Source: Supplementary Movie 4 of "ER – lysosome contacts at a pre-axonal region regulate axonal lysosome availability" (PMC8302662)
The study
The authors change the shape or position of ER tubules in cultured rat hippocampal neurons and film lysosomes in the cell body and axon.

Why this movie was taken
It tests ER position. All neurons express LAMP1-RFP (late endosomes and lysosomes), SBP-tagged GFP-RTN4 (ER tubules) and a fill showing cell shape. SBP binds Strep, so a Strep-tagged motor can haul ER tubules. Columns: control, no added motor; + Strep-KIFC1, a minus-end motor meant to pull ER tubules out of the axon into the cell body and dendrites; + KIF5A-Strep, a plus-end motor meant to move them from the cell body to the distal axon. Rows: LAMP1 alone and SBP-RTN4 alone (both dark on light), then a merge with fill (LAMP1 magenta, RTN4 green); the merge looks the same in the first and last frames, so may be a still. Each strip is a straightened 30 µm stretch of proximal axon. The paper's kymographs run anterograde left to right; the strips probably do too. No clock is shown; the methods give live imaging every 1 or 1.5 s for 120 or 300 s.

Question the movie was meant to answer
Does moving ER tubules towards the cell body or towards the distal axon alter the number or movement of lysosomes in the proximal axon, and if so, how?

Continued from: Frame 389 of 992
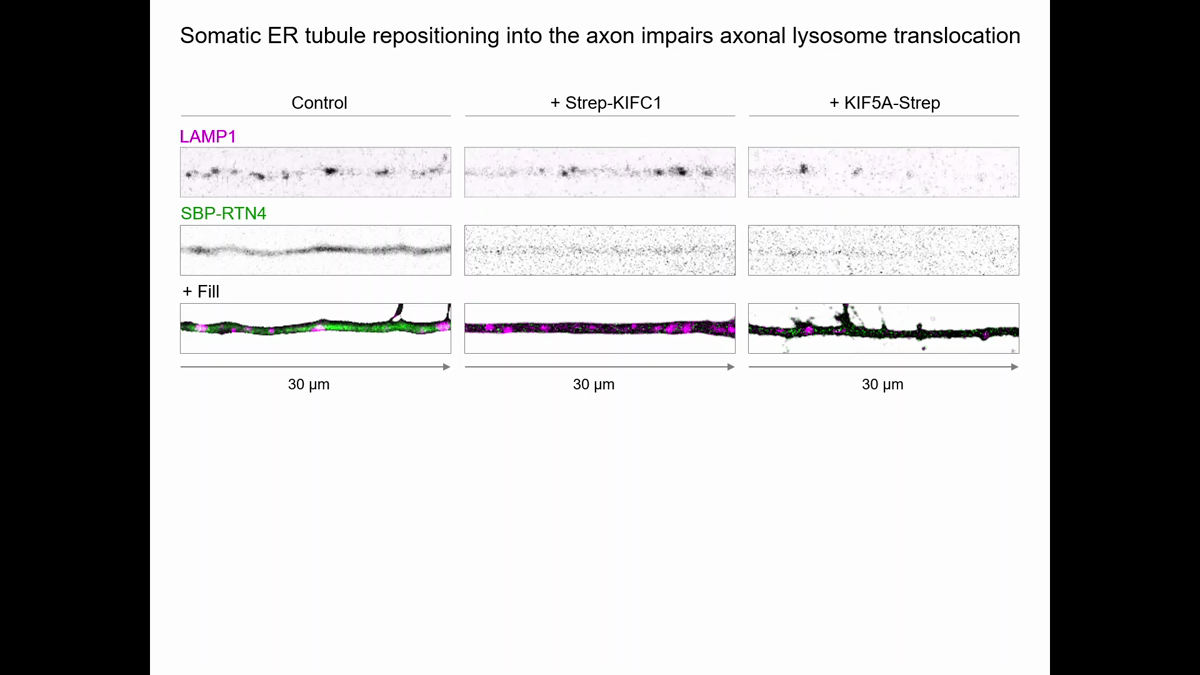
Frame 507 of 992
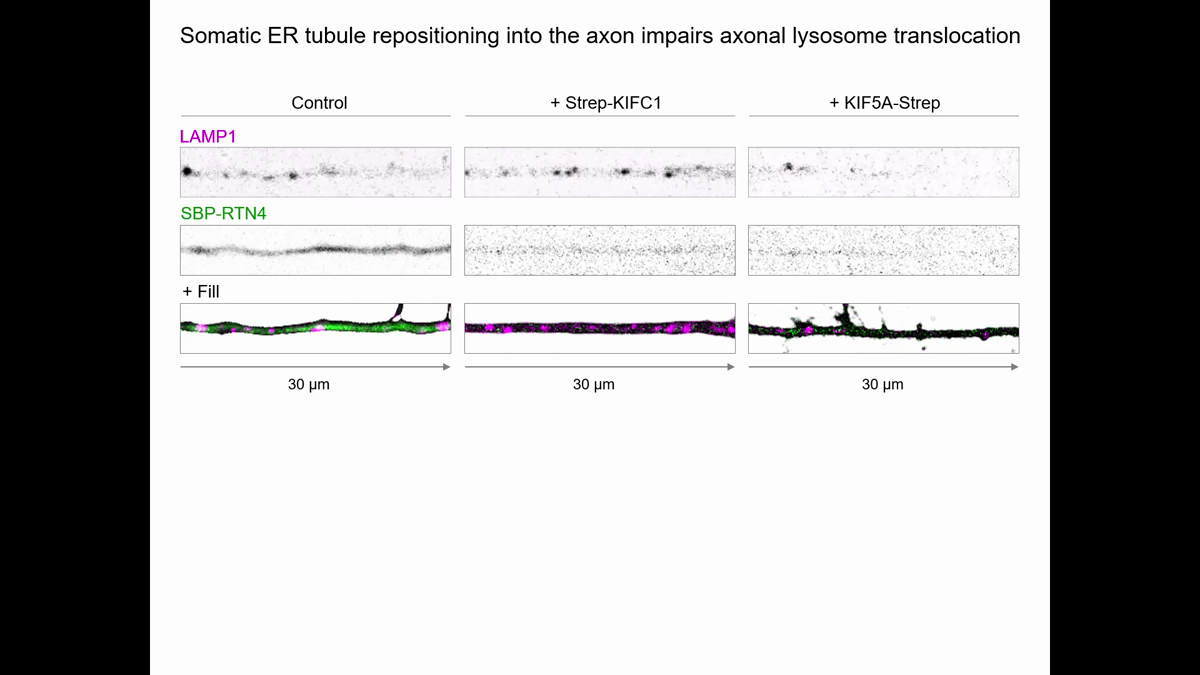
Motors run two-way traffic through the control axon. A large round LAMP1 body appears at the distal edge around frames 409–428 and crosses nearly the whole segment by frame 507. It speeds up from roughly 4 to almost 9 µm per 20 frames, probably under dynein. An elongated carrier enters at the cell-body end at frame 467 and runs to 28 µm by frame 495, about 3 µm per new image, passing the inward body on the way. Its even steps make an identity swap unlikely.

With KIFC1, a lysosome moves inward from 21 to 17.5 µm by frame 411 and parks there, while another stays parked near 12 µm. A further one probably runs inward from 28 to 10 µm, passing both.

With KIF5A, a faint punctum runs inward from 18 µm after frame 395, passes the one parked near 11 µm, and probably exits near frame 471. The bright lysosome then creeps about 1.3 µm inward and leaves a dimmer companion at 5.6 µm, its own signal falling back. The earlier arrivals were therefore probably docked rather than fully fused. Again no outward carrier is seen.

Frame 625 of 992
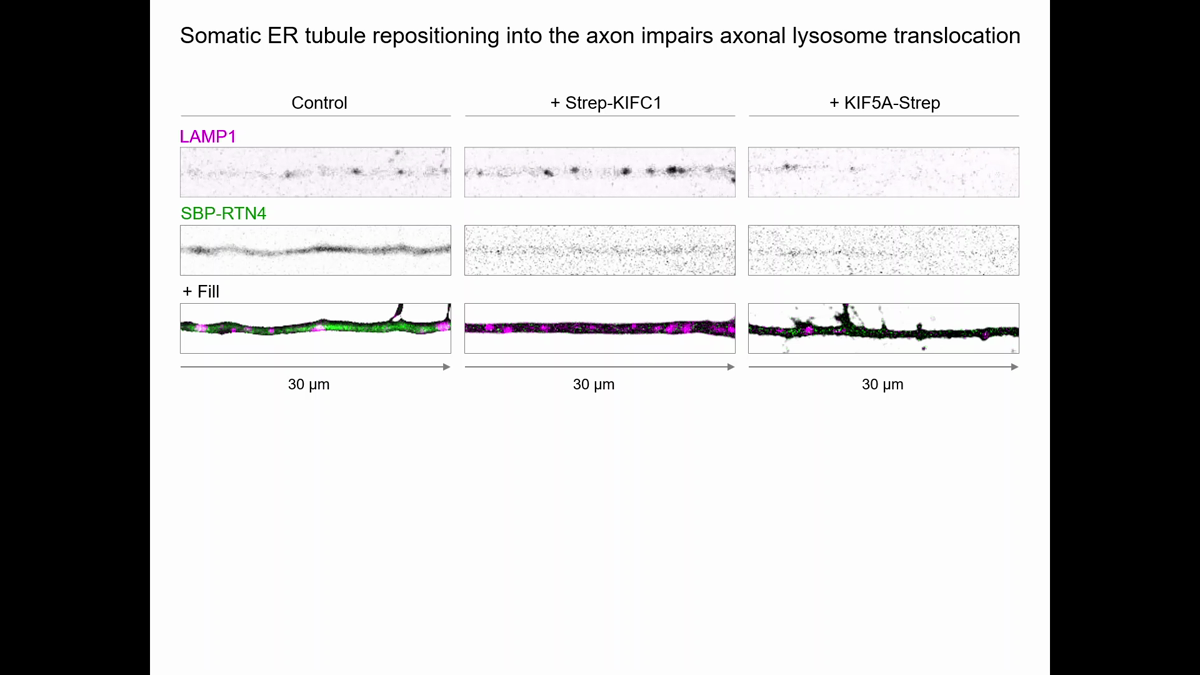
Dynein is probably driving several inward lysosome runs in the KIFC1 axon, with little labelled ER beside them. A body leaves about 22 µm near frame 521, passes the parked lysosomes near 17.5 and 12 µm and exits proximally near frame 565, at about 1.5 µm per new image. Another exits at nearly the same time after slowing near 5 µm, and a distal arrival moves inward and then slows near 25 µm. This pace falls within the control range.

In the control axon, one organelle seems to reverse. A LAMP1 carrier creeps outward from 5 to 8 µm, accelerates to 25 µm by frame 549, and stays there for about 30 frames. A body then leaves that spot inward and exits near frame 621. If it is the same one, kinesin-driven and dynein-driven phases followed each other after a pause. A punctum near 12 µm holds its place throughout.

With KIF5A, a small piece leaves the bright lysosome and exits inward by frame 531. The companion near 5.5 µm briefly approaches the bright one and backs off, and the punctum near 11 µm stays parked. No carrier enters from the cell body, which still favours poor supply.

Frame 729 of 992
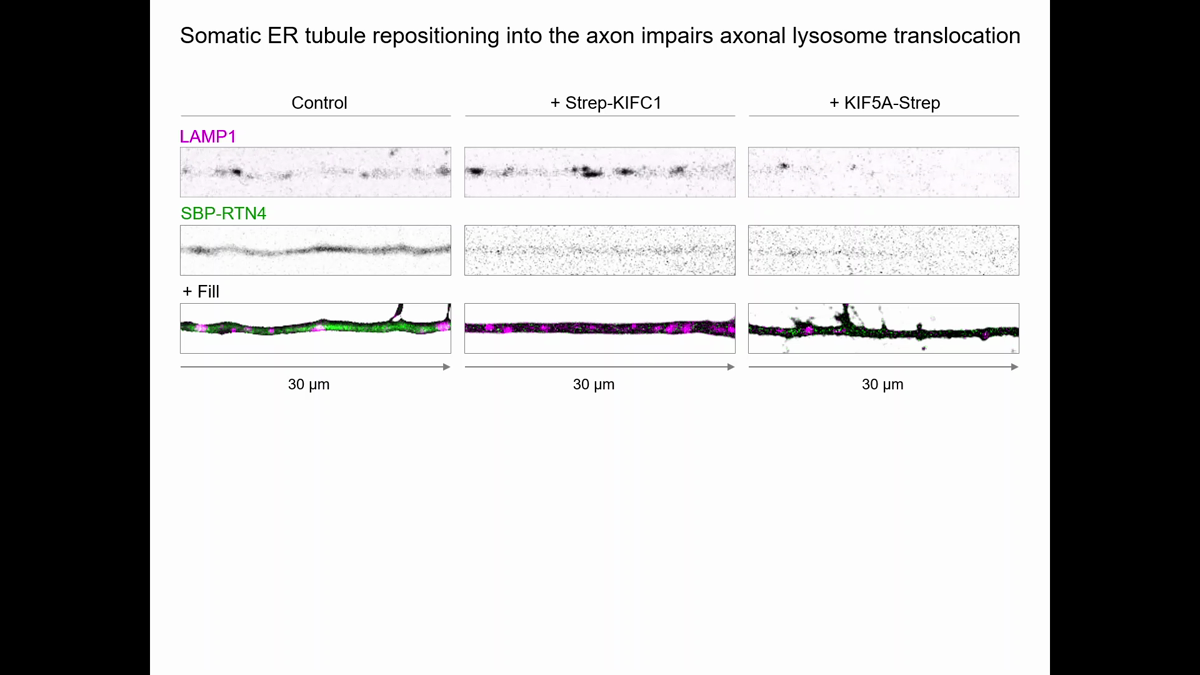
Dynein is probably carrying large lysosomes inward in both the control and KIFC1 axons, so losing labelled axonal ER does not prevent long retrograde runs. In the control, one LAMP1 body exits near frame 680. Another appears beyond the branch by frame 660, slows just proximal to the branch until about frame 703, then covers roughly 14 µm by frame 729. The slowing may reflect the branch or crowded tracks, but one run cannot tell.

With KIFC1, a large body runs from about 23 µm to 11 µm by frame 660, overlapping the parked lysosome near 17.5 µm on the way. It then slows, pauses near 5.5 µm and reaches about 1 µm by the end. A second arrives from the distal side and pauses near 13.5 µm. Around frame 715 an elongated carrier enters from the cell body, passes the inward body and reaches about 13 µm, more than 2 µm per new image and probably kinesin-driven. So lysosomes still enter this axon with little labelled ER.

With KIF5A, the companion rejoins the bright lysosome by about frame 665–685, the punctum near 11 µm stays parked, and no carrier enters.

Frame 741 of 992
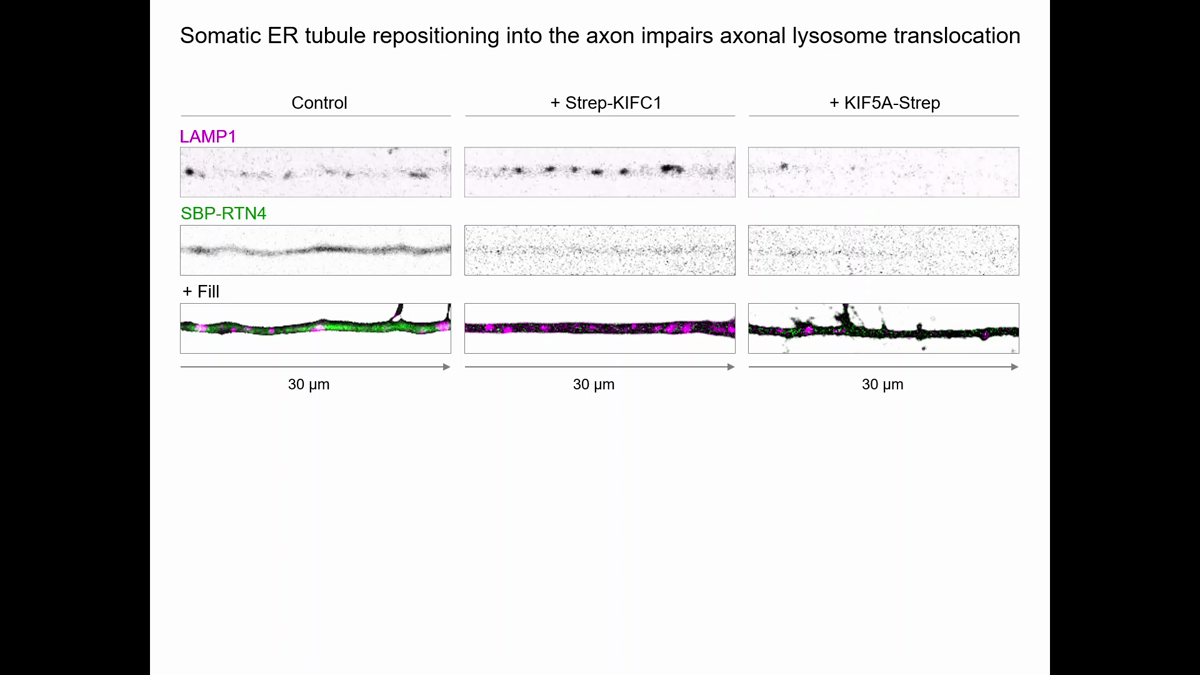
Plus-end kinesin is probably carrying a large lysosome outward in the KIFC1 axon. The elongated LAMP1 carrier that entered from the cell body passes the paused organelle near 13.5 µm and the parked one near 17.5 µm, and reaches about 21–22 µm. The parked organelle stays put, so passing is the simplest reading. The one paused near 13.5 µm starts inward at the same time and reaches about 10 µm, so two lysosomes have crossed. Outward transport, like inward, therefore works with little labelled ER alongside. Meanwhile, the proximal body exits inward.

In the control axon, dynein probably moves the large lysosome about 5 µm further toward the cell body, slowing near the edge, while a distal organelle advances about 2.5 µm inward.

With KIF5A, the bright lysosome and the punctum near 11 µm stay still and no carrier enters. Since KIFC1 also depletes ER from this stretch, missing local tubules alone do not readily explain the lack of outward traffic; loss of somatic ER remains the likelier cause.

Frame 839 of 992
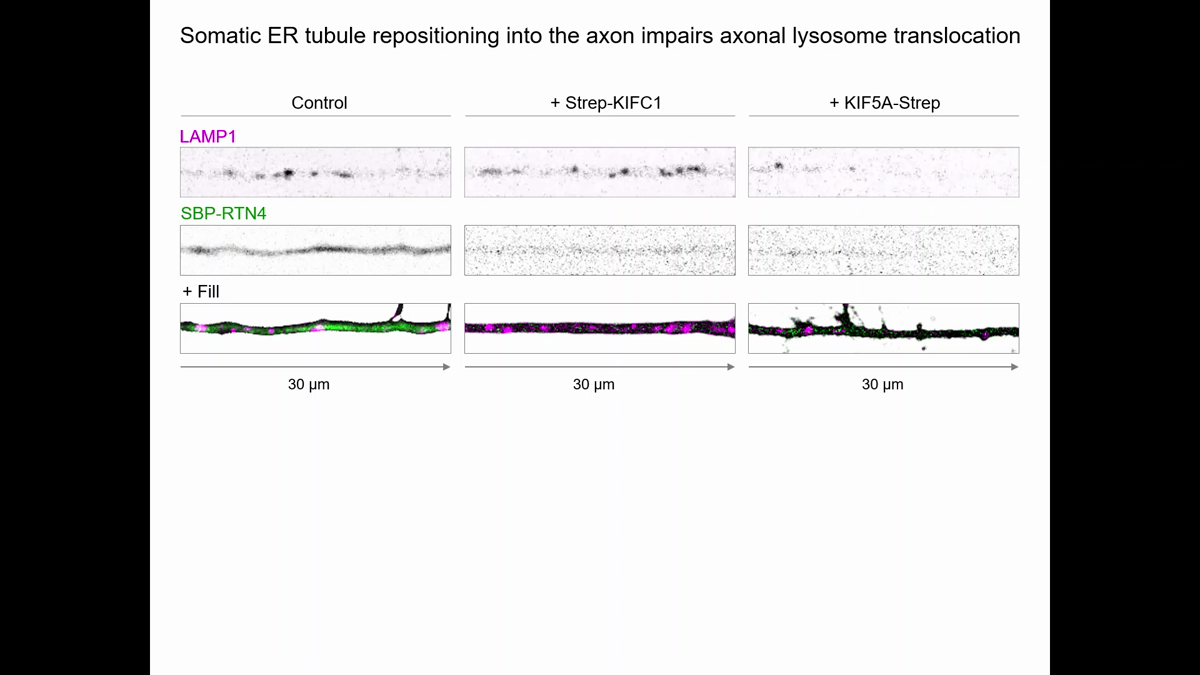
Motors keep exchanging lysosomes around parked ones in the KIFC1 axon, so low RTN4 goes with neither arrest nor depletion. LAMP1 organelles near 12, 17.5 and 24 µm hold their places. The outward carrier leaves distally by frame 751. The inward one that it crossed slows from about 6.5 to 1 µm by frame 775 and is then lost, probably by exiting. Later, a newcomer from the distal axon lingers near the edge, moves about 3 µm inward and nears the organelle at 24 µm.

In the control axon, the large inward body exits proximally. Plus-end kinesin probably then sends a bright body outward: it appears at the cell-body end near frame 825 and reaches about 11.5 µm by the end, nearly 2 µm per new image, where it overlaps a punctum that has stayed there. Smaller puncta drift inward and park near 14.5 and 18 µm.

With KIF5A, the bright lysosome shifts about 0.6 µm inward late on, and the punctum near 11 µm stays put, which argues against axon drift. No carrier enters from the cell body, so supply still looks poor, in keeping with a need for somatic ER.

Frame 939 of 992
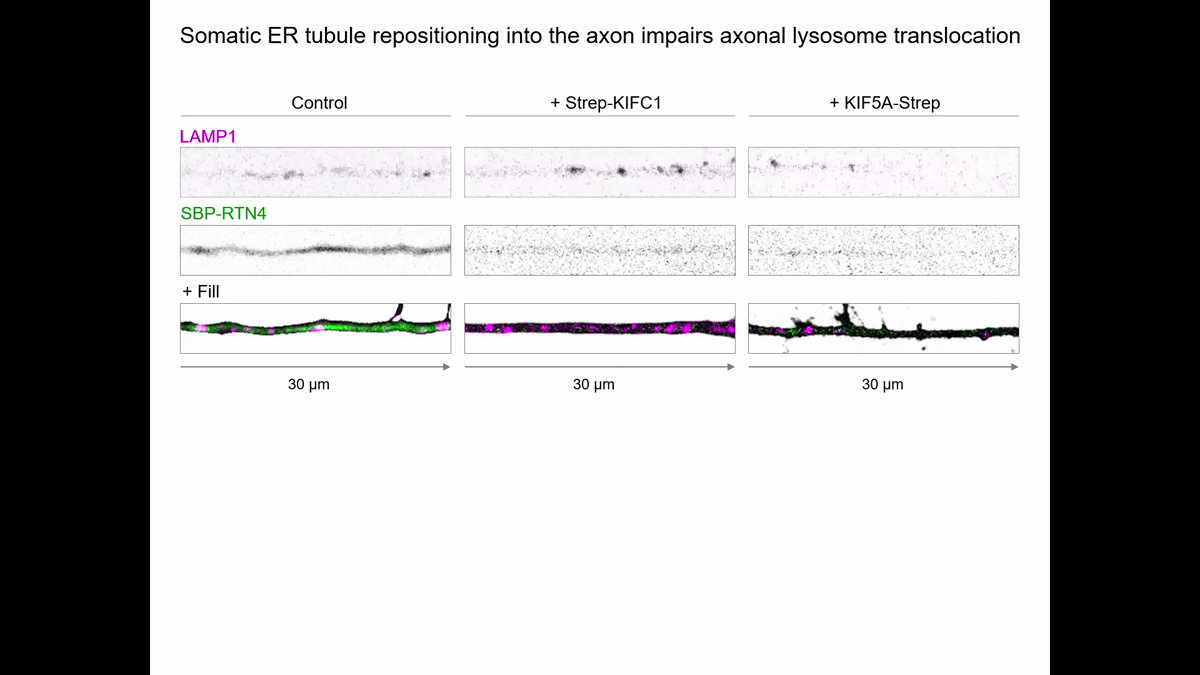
Plus-end kinesin is probably sending large lysosomes outward in the control axon. The LAMP1 body near 12 µm moves on to about 18 µm by frame 851 and 27.5 µm by frame 869, then slows and leaves distally. A second, elongated body enters from the cell body at frame 883 and reaches 27 µm by frame 903, in even steps of about 3.6 µm per new image, the fastest run here. The shaft ends with only small, faint puncta apart from one organelle returning from the distal edge.

With KIFC1, lysosomes near 12, 17.5 and 24 µm stay parked. One runs inward from about 14 µm, pauses near 9 µm and exits by about frame 908. Inward traffic continues alongside parked organelles where labelled ER is scarce.

With KIF5A, dynein probably carries a faint lysosome inward: it pauses near 17.7 µm, leaves after frame 870, passes the punctum parked near 11 µm, reaches 5 µm by frame 911 and probably goes on past the bright one. The bright lysosome creeps only about 0.5 µm inward. No outward carrier like those in the control can be followed, so return traffic persists while lysosomes rarely enter when ER is hauled from the cell body.

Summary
Motors moved lysosomes along proximal axons while ER tubules were repositioned. About 300 images play between frames 38 and 939, three frames each, which fits 1 s imaging for 300 s. The control axon kept a continuous RTN4-labelled strand and busy two-way traffic. Dynein probably drove large LAMP1 bodies inward at about 1.0–1.7 µm per image (frames 41–111, 429–507, 657–741), and kinesins probably drove carriers outward at about 1.4–3.6 (95–105, 249–273, 467–495, 825–869, 883–903).

With KIFC1, RTN4 was almost gone, yet the axon stayed well stocked. Lysosomes parked near 12, 17.5 and 24 µm while others ran inward (77–141, 521–565, 623–731) and outward (217–265, 355–383, 717–751).

With KIF5A, lysosomes were few: about 2 bright puncta per image, against 4–9 in the control and 7–9 with KIFC1. Several LAMP1 puncta ran inward (185–245, 217–279, 275–329, 395–447, 871–911) at about 0.7–0.9 µm per image including slow stretches. No outward run was found in the whole movie.

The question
The movie answers partly. Moving ER toward the distal axon went with few lysosomes and no detectable outward transport, while inward transport persisted. Moving it toward the cell body left numbers and two-way movement largely preserved. Because both axons lack labelled ER here, local loss alone does not readily explain the KIF5A result. Loss of somatic ER, and so of lysosome release into the axon, fits better and agrees with the authors' on-screen title. In other cells the ER protein protrudin hands kinesin-1 to late endosomes and lysosomes (PMC6927751), one way somatic ER could matter. But there is one axon per condition, the RTN4 strips are stills showing neither cell body nor distal axon, and image contrast may differ between columns. Excess KIF5A could itself disturb outward transport. Small differences in speed or pausing cannot be judged.

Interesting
First, the KIF5A axon is one-way: inward carriers keep coming although none is seen to enter. They may be older lysosomes from beyond this stretch, or may form distally by maturation of late endosomes and autophagosomes. I am fairly sure of the asymmetry in this axon, not of the source. Photoconverting LAMP1 in the cell body or the distal axon would test it, and KIF5A without Strep would separate motor excess from ER loss.

Second, inward puncta gather at the bright KIF5A lysosome. Its signal rises about 60% after two arrivals (frames 300–370) and falls back when a companion separates (475–500), so docking is likelier than complete fusion. It also creeps from about 6.3 to 2.5 µm while a neighbour near 11 µm stays put, which argues against drift. A content-mixing assay would test fusion.

Third, lysosomes park for hundreds of frames while others pass. In the KIFC1 axon one arrived near 17.5 µm by frame 411 and stayed to the end, while one parked at 4.5 µm left near frame 330. The control also has fainter held puncta, near 12 µm and at the branch, so parking does not require loss of axonal ER. Presynaptic sites, actin patches or microtubule ends could hold them; my confidence in any cause is low. Co-imaging those markers would test it.

